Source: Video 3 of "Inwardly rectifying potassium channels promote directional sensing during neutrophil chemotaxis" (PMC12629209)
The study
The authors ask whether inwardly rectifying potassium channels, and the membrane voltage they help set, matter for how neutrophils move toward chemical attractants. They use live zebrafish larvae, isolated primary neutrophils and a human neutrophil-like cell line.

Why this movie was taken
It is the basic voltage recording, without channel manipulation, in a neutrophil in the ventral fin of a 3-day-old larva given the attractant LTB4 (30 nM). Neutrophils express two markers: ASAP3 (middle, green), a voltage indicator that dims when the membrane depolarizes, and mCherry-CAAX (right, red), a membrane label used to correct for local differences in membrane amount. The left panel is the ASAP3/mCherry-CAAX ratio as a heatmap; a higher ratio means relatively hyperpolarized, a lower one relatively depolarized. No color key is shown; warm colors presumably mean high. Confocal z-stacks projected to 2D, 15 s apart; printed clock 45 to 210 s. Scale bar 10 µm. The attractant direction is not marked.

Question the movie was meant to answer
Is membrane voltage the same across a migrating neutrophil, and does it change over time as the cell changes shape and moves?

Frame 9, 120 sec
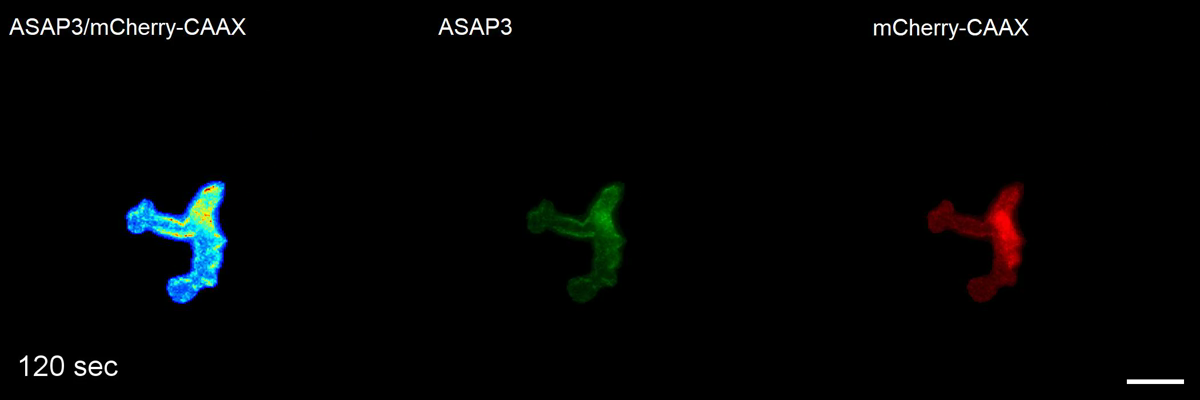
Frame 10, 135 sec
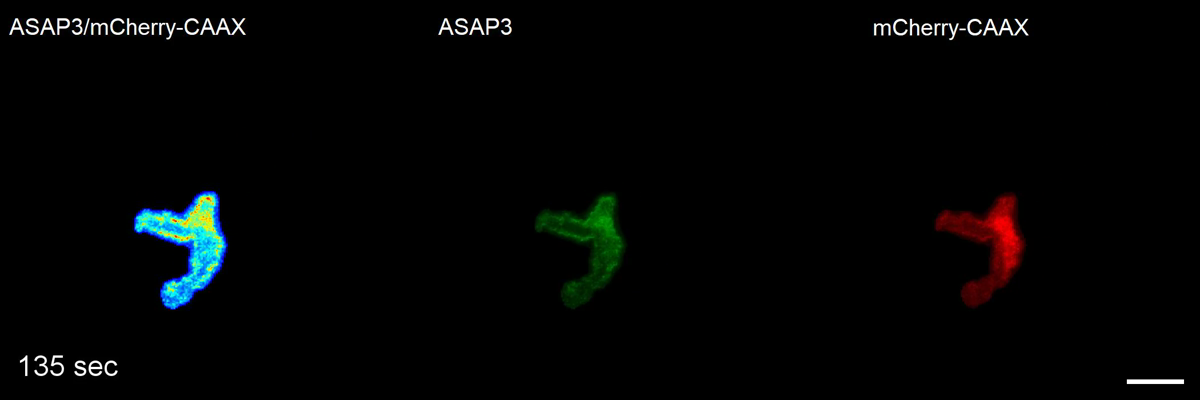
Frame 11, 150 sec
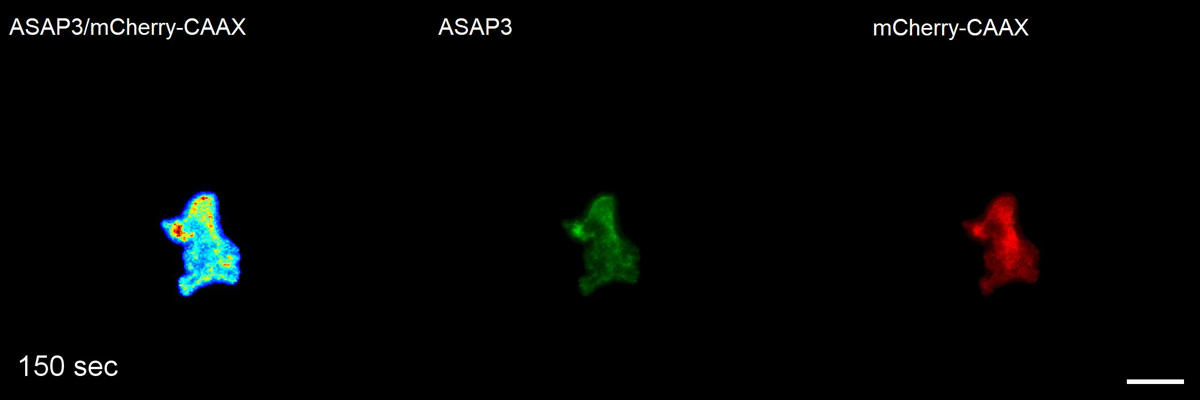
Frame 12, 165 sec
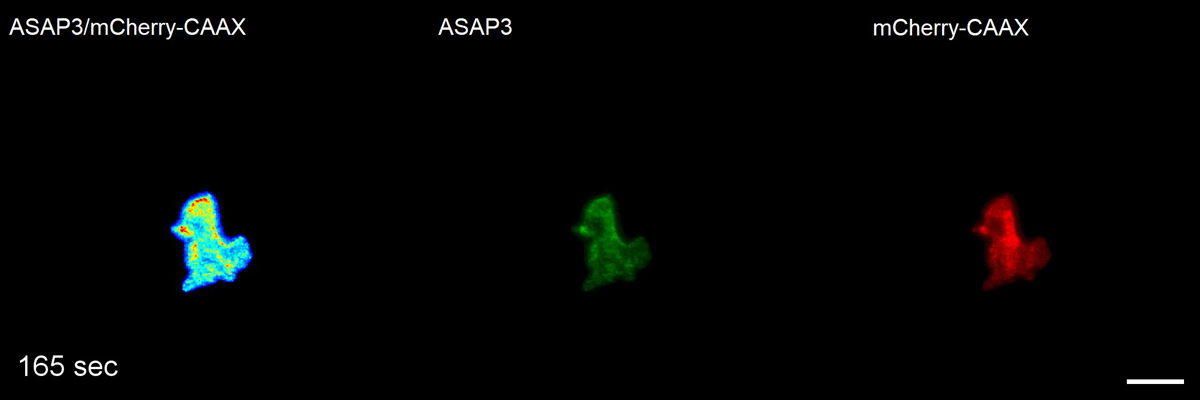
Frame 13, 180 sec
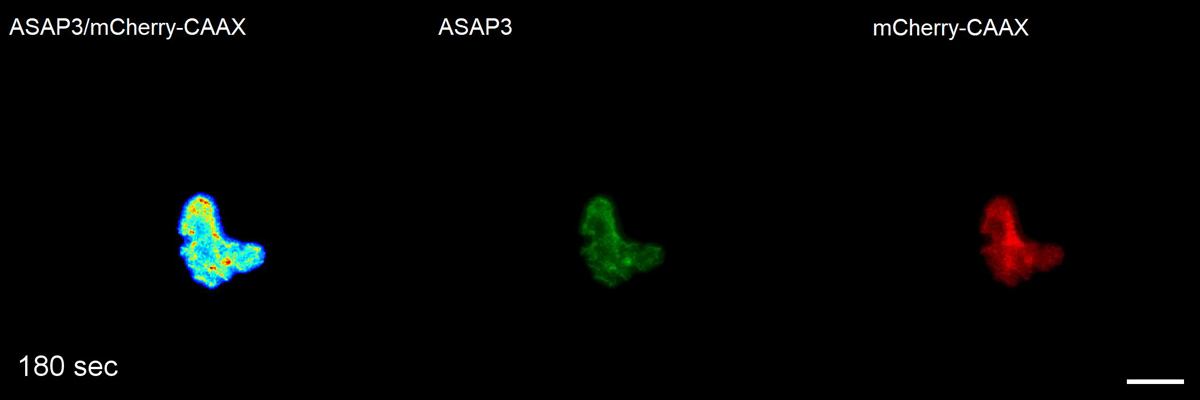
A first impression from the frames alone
The neutrophil re-enters the same patch of tissue it had left, with a similar low-ratio knob. Seen: the round knob at 210 s lies at almost the same place in the field as the forward knob at 120 s (within about 1 µm by eye). Between them the forward arm withdrew and that end rounded back by 180 s. Both knobs are smooth, weakly labelled and mostly low in ASAP3/mCherry-CAAX. The notes treat the last knob as a new shift of leading activity. Inference: the cell may be probing a fixed opening or soft spot in the fin tissue, following a fixed local cue, or keeping a local memory (cortex weakness, residual Rac or PI3K activity). The shared low ratio could then belong to the site and shape (a thin bleb squeezed through a gap) rather than to a fresh voltage event. Coincidence is quite possible with one cell and two visits.

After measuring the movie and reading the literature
A recently withdrawn cell corner bulges out again
One migrating neutrophil pushed out a small smooth bulge within a micrometre of where it had one 90 seconds earlier, but that corner of the cell was clearly empty in only one frame in between, and nothing in the movie shows that the tissue spot or a cell memory caused the return.

What cannot be tested comes first. The movie has no background signal even at gain 12, so 'the same patch of tissue' cannot be checked, and there is no marker for cortex, Rac, PI3K or tissue gaps. The claim rests on one return in one cell.

The position match is real in the image frame. Knob centres at 120 and 210 s lie 0.88 um apart; the first knob itself moved 1.18 um between 120 and 135 s.

The story of leaving and re-entering is overstated. The later site was still 76-94% covered at 150 s and 40-57% at 165 s, was vacant at 180 s with the cell edge 1.5-2.0 um from its centre, and was 28-38% refilled at 195 s, across nine thresholds. The 195 s refill is this cell's only large re-occupied patch, 1 of 17. Other cells gave 0 of 11, 0 of 20 and 1 of 17. By then the cell was nearly stationary: 2.4 um net from 150 to 210 s, after 24.4 um in the first 120 s.

Chance tests point both ways. Ground gained at 195 and 210 s was previously occupied in 67% and 55% of pixels against 49% and 56% expected. But a knob placed uniformly round the outline would match the 120 s position in only 0.2-0.7% of placements, or any earlier lobe in 2.6-7.6%. The target was chosen after seeing the movie, and protrusions are not uniform. Pure random placement is therefore less likely than a persisting corner, but a corner, a cell memory and a tissue cue are not separated.

The shared low ratio is not consistent. In the heatmap both knobs rank lowest, but by displayed green/red relative to the same cell the 120 s knob is ordinary (1.01) and the 210 s knob low (0.79), although absolute values are both 0.58. The same place reads 1.01-1.04 from 120 to 165 s, so low ratio is not a property of the site. The heatmap follows ASAP3 brightness (rho 0.87) more than displayed green/red (0.46); display scaling is unknown, so I do not say the paper's ratio is wrong.

The paper prints this cell and its outlines (Fig. 3B, C) without remarking on the overlap in the passages read. Reuse of protrusion positions is known, mainly in Dictyostelium, and retracted HL-60 fronts can be restarted by stimulation.

My reading: re-extension from a corner briefly drawn back, about 62%; memory about 17%, tissue cue about 12%, drift or projection about 9%.

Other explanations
1. Short-term positional memory of protrusion sites in the cell (about 17%). For: such memory is published for Dictyostelium and suggested for neutrophils; the match is closer than uniform placement gives. Against: one event, no marker; overall the cell re-covers ground less than distance-matched expectation (0.14 vs 0.33), and local Rac inhibition at HL-60 fronts predicts destabilised, not favoured, fronts.
2. Fixed opening, soft spot or local cue in tissue (about 12%). For: same positional match; neutrophils deform keratinocytes in larval zebrafish. Against: no tissue label or landmark; smooth dim lobes also occur elsewhere in this cell (upper-left at 120 s, right at 165 s). Needed test, registration to tissue, cannot be run.
3. Drift, or two depths overlaid by projection (about 9%). Neither can be checked in this file.
Low ratio: for 120-135 s a dimness/display effect is favoured, since relative displayed G/R is 1.01. At 210 s relative G/R is 0.79, so a real low ratio is possible, from one disc. The first reader's option that the low ratio belongs to the site is contradicted (1.01-1.04 at 120-165 s in the same place); that it belongs to a thin, dim shape is partly in line with the heatmap behaviour.

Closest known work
Nearest: PMC7465517 (opened at passages), a review: new pseudopods start near earlier ones, and the next-next pseudopod tends to start at the same position on the cell; mainly Dictyostelium, suggested for neutrophils. Same: reuse of a protrusion position. Left as new: one in vivo example in a zebrafish fin neutrophil, cause untested.
PMC10150694 (passages): in HL-60 cells a retracting front resists restart until retraction is complete; late stimulation then reversed 36 of 97 cells. Differs: optogenetically driven, in channels.
PMC8257581 (passages): cells on micropatterns leave footprints that bias them to visited ground. Differs: in vitro, trajectory scale.
PMC12140350 (passages): neutrophil blebs under soft confinement and keratinocyte deformation in larval zebrafish. Differs: no revisit of a site in the passages read.
PMC10553818 (passages): local Rac inhibition at HL-60 fronts; opposing expectation.
PMC5532237 (abstract only): Dictyostelium bleb sites predicted from cell geometry.

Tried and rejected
Tissue registration: cannot be run, no background signal. Pixel-level re-occupation excess: below expectation in all four cells, but the test mixes in forward persistence and would miss one rare revisit. First sliding-knob null had an offset of zero taken from the outline; rerun with the correct offset and with the empty 180 s frame, which made the match rarer and lowered my confidence in plain coincidence. Curvature tip finder missed visible lobes (one tip at 180 s), so its 13% and 47% figures are rough. Patch scoring did not count the 210 s knob itself, only the 195 s refill beside it, as the patch rule is strict. A first draft misstated the late centroid movement as about 3.6 um net; it is 2.4 um net, 3.9 um path. Heatmap and displayed G/R disagree and channel display scaling is unknown, so neither is taken as voltage; the (G-15)/(R+80) fit lies at the edge of its search grid.

